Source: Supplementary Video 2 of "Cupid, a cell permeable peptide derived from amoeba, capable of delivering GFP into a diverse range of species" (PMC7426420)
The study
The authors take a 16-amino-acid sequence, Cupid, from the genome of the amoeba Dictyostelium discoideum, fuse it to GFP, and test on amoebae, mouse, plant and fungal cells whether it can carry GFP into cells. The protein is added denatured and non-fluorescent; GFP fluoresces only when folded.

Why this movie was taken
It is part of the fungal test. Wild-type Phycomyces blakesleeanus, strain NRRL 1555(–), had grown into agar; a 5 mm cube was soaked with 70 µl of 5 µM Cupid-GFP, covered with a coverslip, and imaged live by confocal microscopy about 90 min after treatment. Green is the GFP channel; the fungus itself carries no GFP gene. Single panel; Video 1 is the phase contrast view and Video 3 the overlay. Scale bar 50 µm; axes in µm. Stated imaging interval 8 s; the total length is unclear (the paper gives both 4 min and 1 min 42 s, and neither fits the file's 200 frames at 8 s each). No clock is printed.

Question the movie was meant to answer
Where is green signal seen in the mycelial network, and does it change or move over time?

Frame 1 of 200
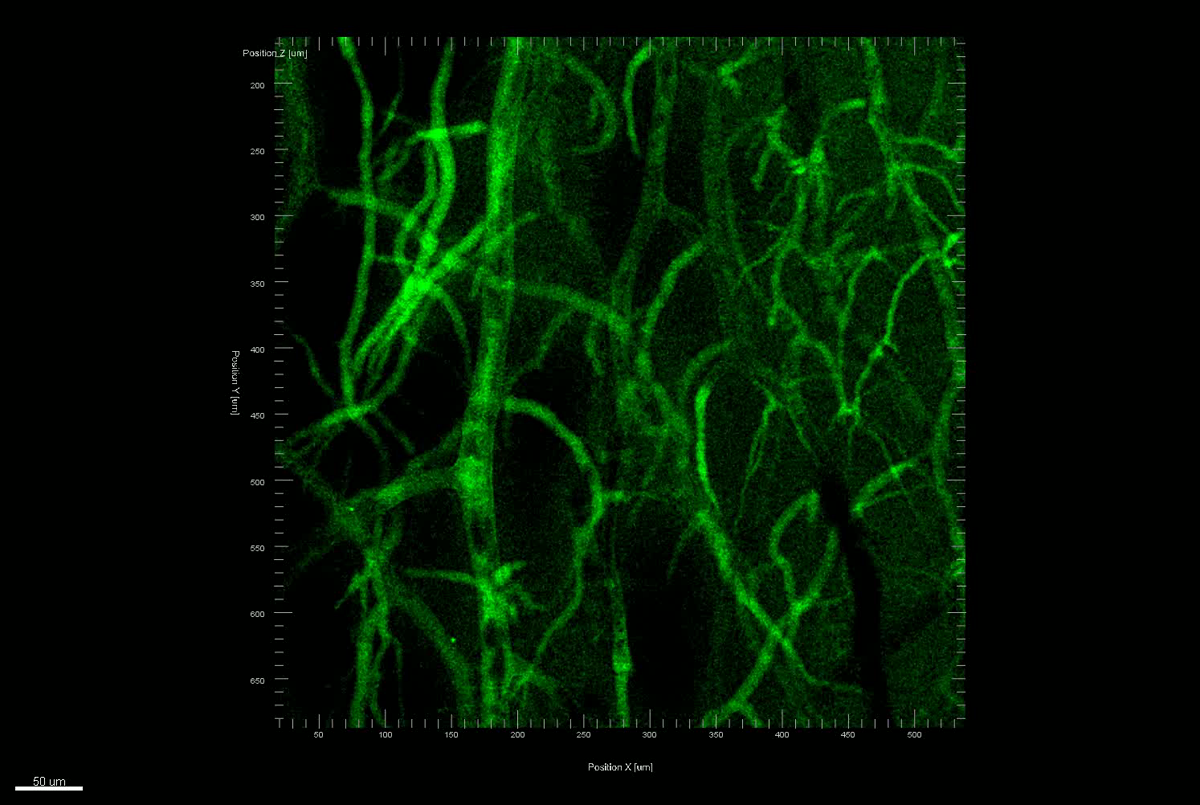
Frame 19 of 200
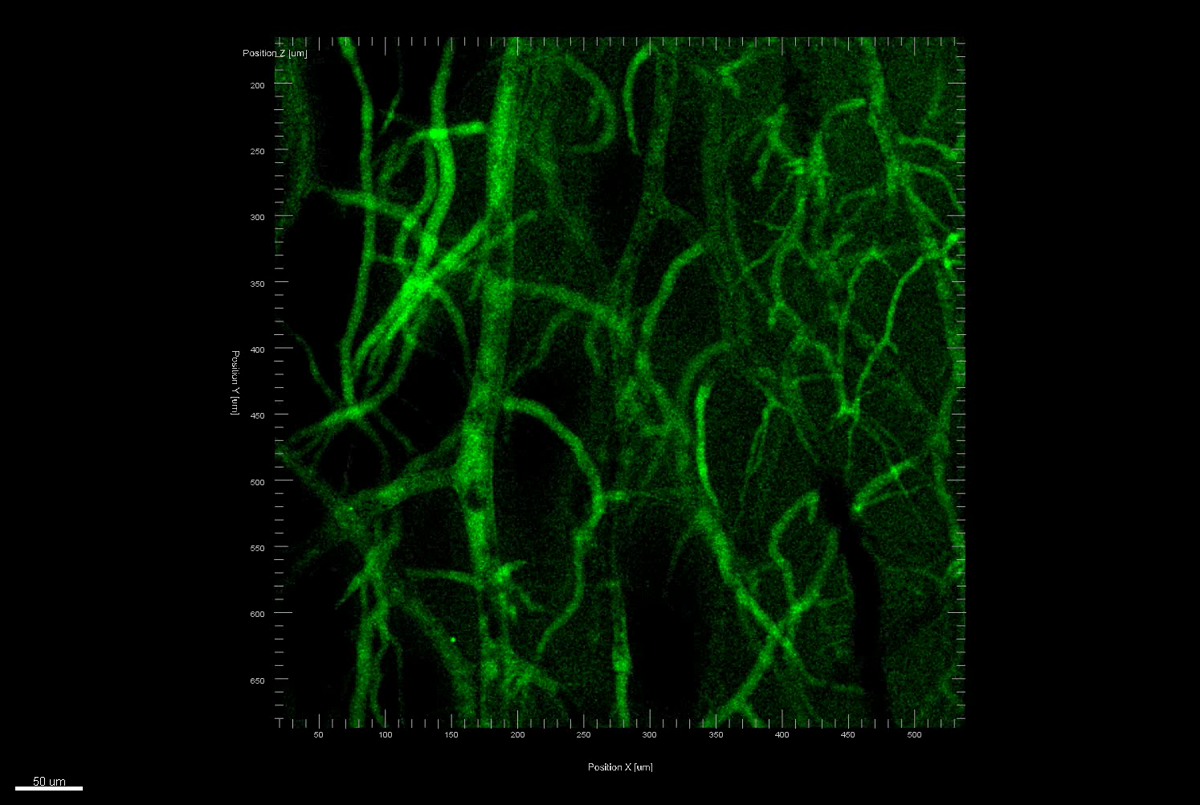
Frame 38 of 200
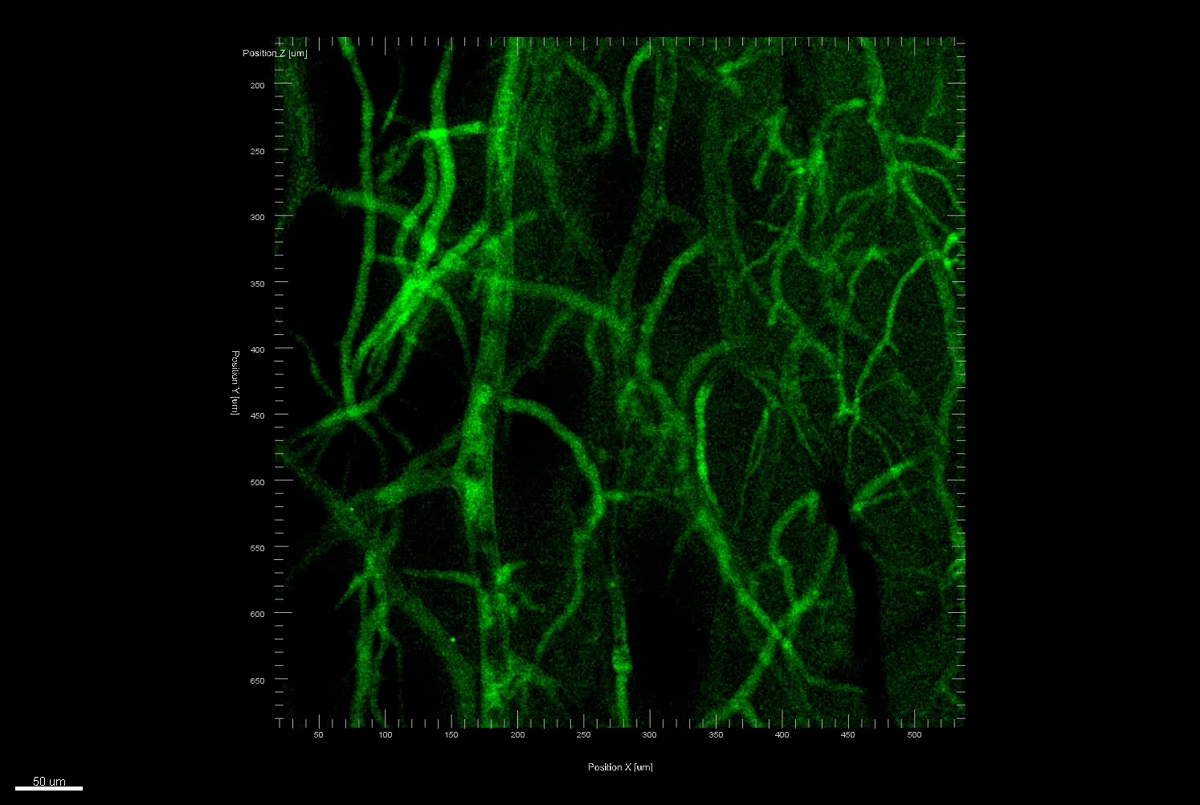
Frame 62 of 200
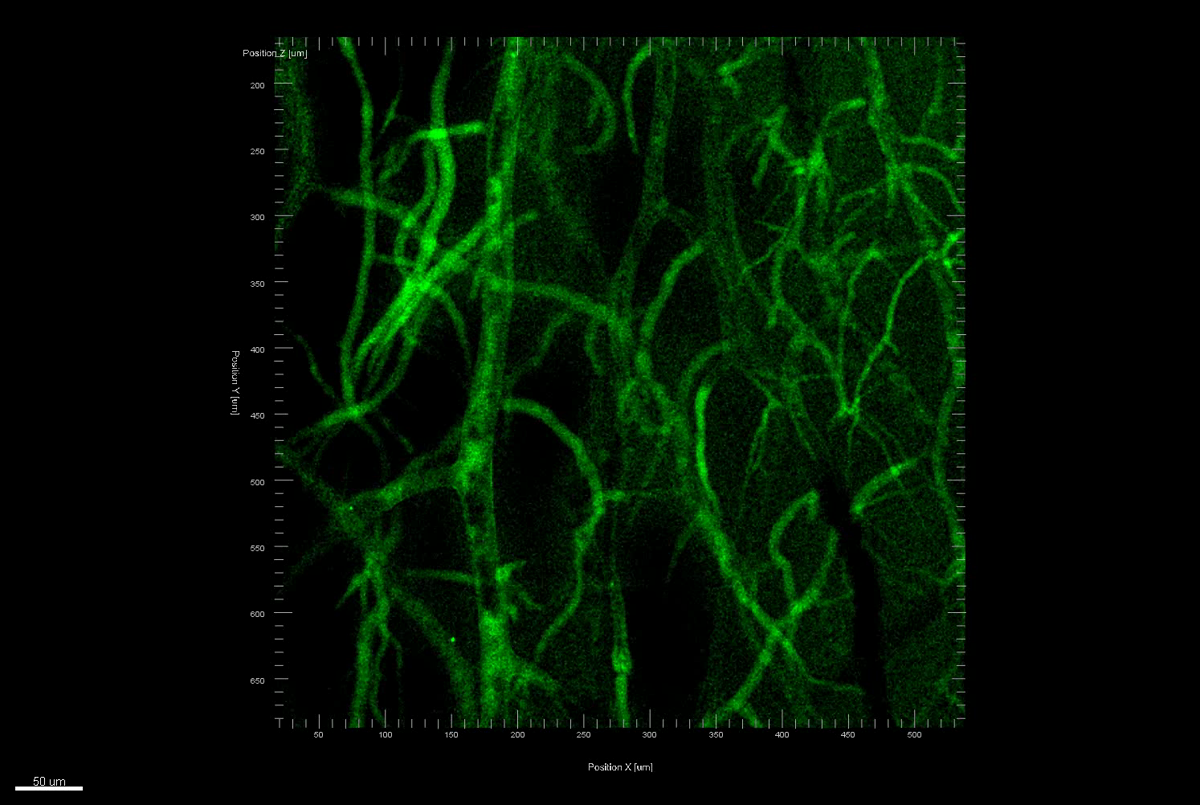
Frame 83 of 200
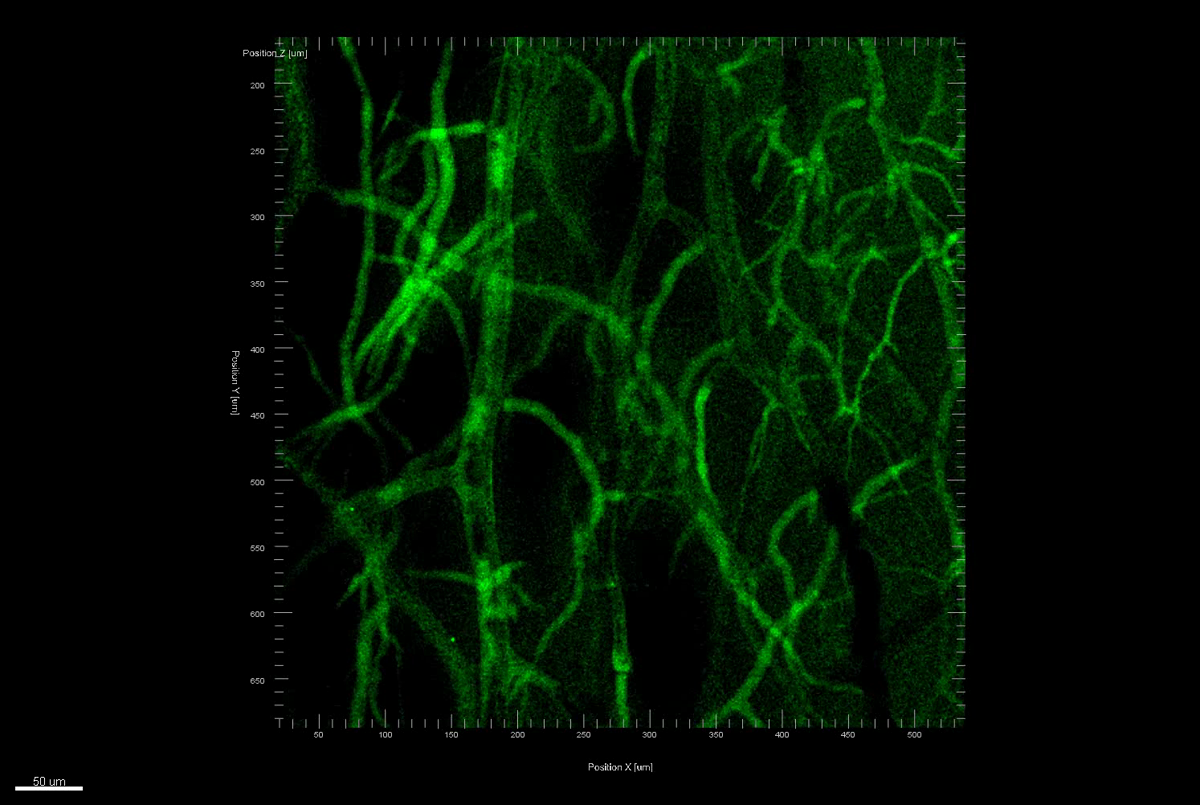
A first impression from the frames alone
Two opposed streams share one trunk, with small granules moving faster than the main stream. The frames, as tracked in the notes, show clear fluid and large granular bodies moving toward the arched branch at about 1-2 µm per frame. Small dark granules run the other way at nearly 3 µm per frame throughout. One pressure gradient along one open tube cannot drive both directions. Inference: a motor-driven return lane, or a return current along the cortex or a central cytoskeletal bundle, is superimposed on a bulk flow. This sorts cargo by size: large aggregates go one way and small granules the other. Two-way organelle traffic is known in fungi; the unusual part is that it persists beside packed bodies that nearly fill the tube.

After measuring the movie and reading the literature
Two-way traffic inside one fungal tube
In one wide thread of the fungus Phycomyces, large dark clumps and the green fluid between them drift one way while other granules pass them faster the other way, and at least one body was seen to turn round and join the main drift.

What cannot be tested comes first. There is one hypha, one acquisition, no z-stack, no inhibitor, no untreated movie and no reliable clock. Cause and depth stay open.

What is seen is clear. The trunk is one broad hypha with visible side walls in the phase movie, which shares its field with the green movie. Kymographs along parallel lanes show broad dark clumps, and the bright GFP-filled gaps between them, moving up at about 1.5 µm per frame, crossed by thin dark tracks moving down at about 2.3-3 µm per frame. Of 165 linked tracks, 44 go down and 97 up; shuffled frames give none. A separate segment test finds 44 of 114 against 2 of 114 shuffled. Green shows the down tracks well only mid-tube, and they weaken in several late windows.

Aliasing and a second hypha explain this poorly. The granules are isolated and move a few pixels per frame, and no second pair of walls is seen. One body runs down beside a clump, stops at frame 115 and leaves upward with the next material. About three more such turns are visible in the kymograph but unmeasured, and the automatic linker found none.

The interpretation survives only in part. Large objects do mostly go up (18 of 20), but small ones go both ways (21 down, 34 up), so cargo is not cleanly sorted by size. Small objects are also faster going down than up (2.45 against 1.54 µm per frame), so speed follows direction. Position matters in the upper two thirds: left 41 up and 3 down, right 12 up and 30 down; further down this pattern is lost. Clumps cover about 57% of the width, leaving room to pass.

The inference that one pressure gradient cannot drive both streams is reasonable and points to motors. A passive return current should speed up where clumps narrow the lane; down speed was 2.49 in both situations, though with only 13 and 11 segments. That is mild evidence, not proof. Mounting pressure or the peptide solution may have altered the flow.

The source paper mentions cytoplasmic flow and moving GFP but, in the passages read, no opposing streams; Fig. 5 and the supplement add stills and a legend. A 2025 study of mycorrhizal fungi, opened in part, already reports simultaneous antiparallel streams in single hyphae with abrupt direction switching, mechanism unknown. This is an undescribed Phycomyces example of a known behaviour; its modest extra is seeing clumps, marked fluid and granules together.

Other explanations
1) Second hypha over or under the trunk (about 4%): against, the lane stays within the trunk's walls, no second wall pair is seen, and one body changes streams. No z-stack, and a body in projection could be mislinked, so not closed.
2) Aliasing (about 2%): against, isolated non-periodic granules move about 3-4 px/frame in continuous lines; shuffling gives 0 tracks.
3) Passive return current around the clumps, e.g. upward drive in a closed-end tube (about 15%): for, turning bodies are seen near clump edges; against, equal down speed beside clumps and in gaps (n=13 and 11). Not excluded: fluid speed in the lane was not measured.
4) Drift, focus, bleaching, codec (about 1%): against, static structures show no matching motion, intensity falls smoothly from 21.4 to 14.7, and the 12-frame steps look like keyframes.
5) Streaming altered by the coverslip pressure or the 70 µl of peptide solution: cannot be excluded; the untreated control is a still pair (Fig. 5a, b), not a movie. This would change the cause, not the observation.

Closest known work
PMC11882455 (Nature 2025, arbuscular mycorrhizal networks; passages opened) is the nearest. Same: bright-field kymographs show 'simultaneous antiparallel streams of particles within each hyphae', speeds varying in time and space and 'abrupt direction switching', bidirectional in most of 1,600 videos; mechanism left open. Differs: Rhizophagus, not Phycomyces; passages read describe no clumps filling half the tube, no added GFP fluid marker, no clump-versus-granule comparison. Left as new: a Phycomyces example (n=1 hypha) with clumps, marked fluid and granules visible together.
PMC9637149 (Phycomyces hyphal lipid droplets; keyword search only): no streaming passage found.
PMC2694278 (Neurospora streaming; title only, not opened).
Classical Phycomyces streaming papers are a recalled lead, not tested; searches 17, 18, 32 and 34 found no open paper on two-way streaming in Phycomyces hyphae.

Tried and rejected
Strict size sorting (21 small down, 34 small up; p=0.09). Clumps nearly filling the tube (57% of width). Fixed left/right lanes along the whole trunk (true only at y<500; my earlier wording that the left is almost wholly upward was too broad). Faster granules where clumps squeeze the lane (2.49 in both; n=13, 11). Automatic reversal count (0 linked, so it missed the turn that ridge following recovered; it is no evidence of absence). Forty-frame stacks hit their cap of 29-30 of 30 and are not a usable count. Seven other hyphae: the same coarse measure showed the known trunk counter-stream at only 1.3 x, so a negative there is weak. A check was a syntax error; a check crashed after printing the cited tracks.

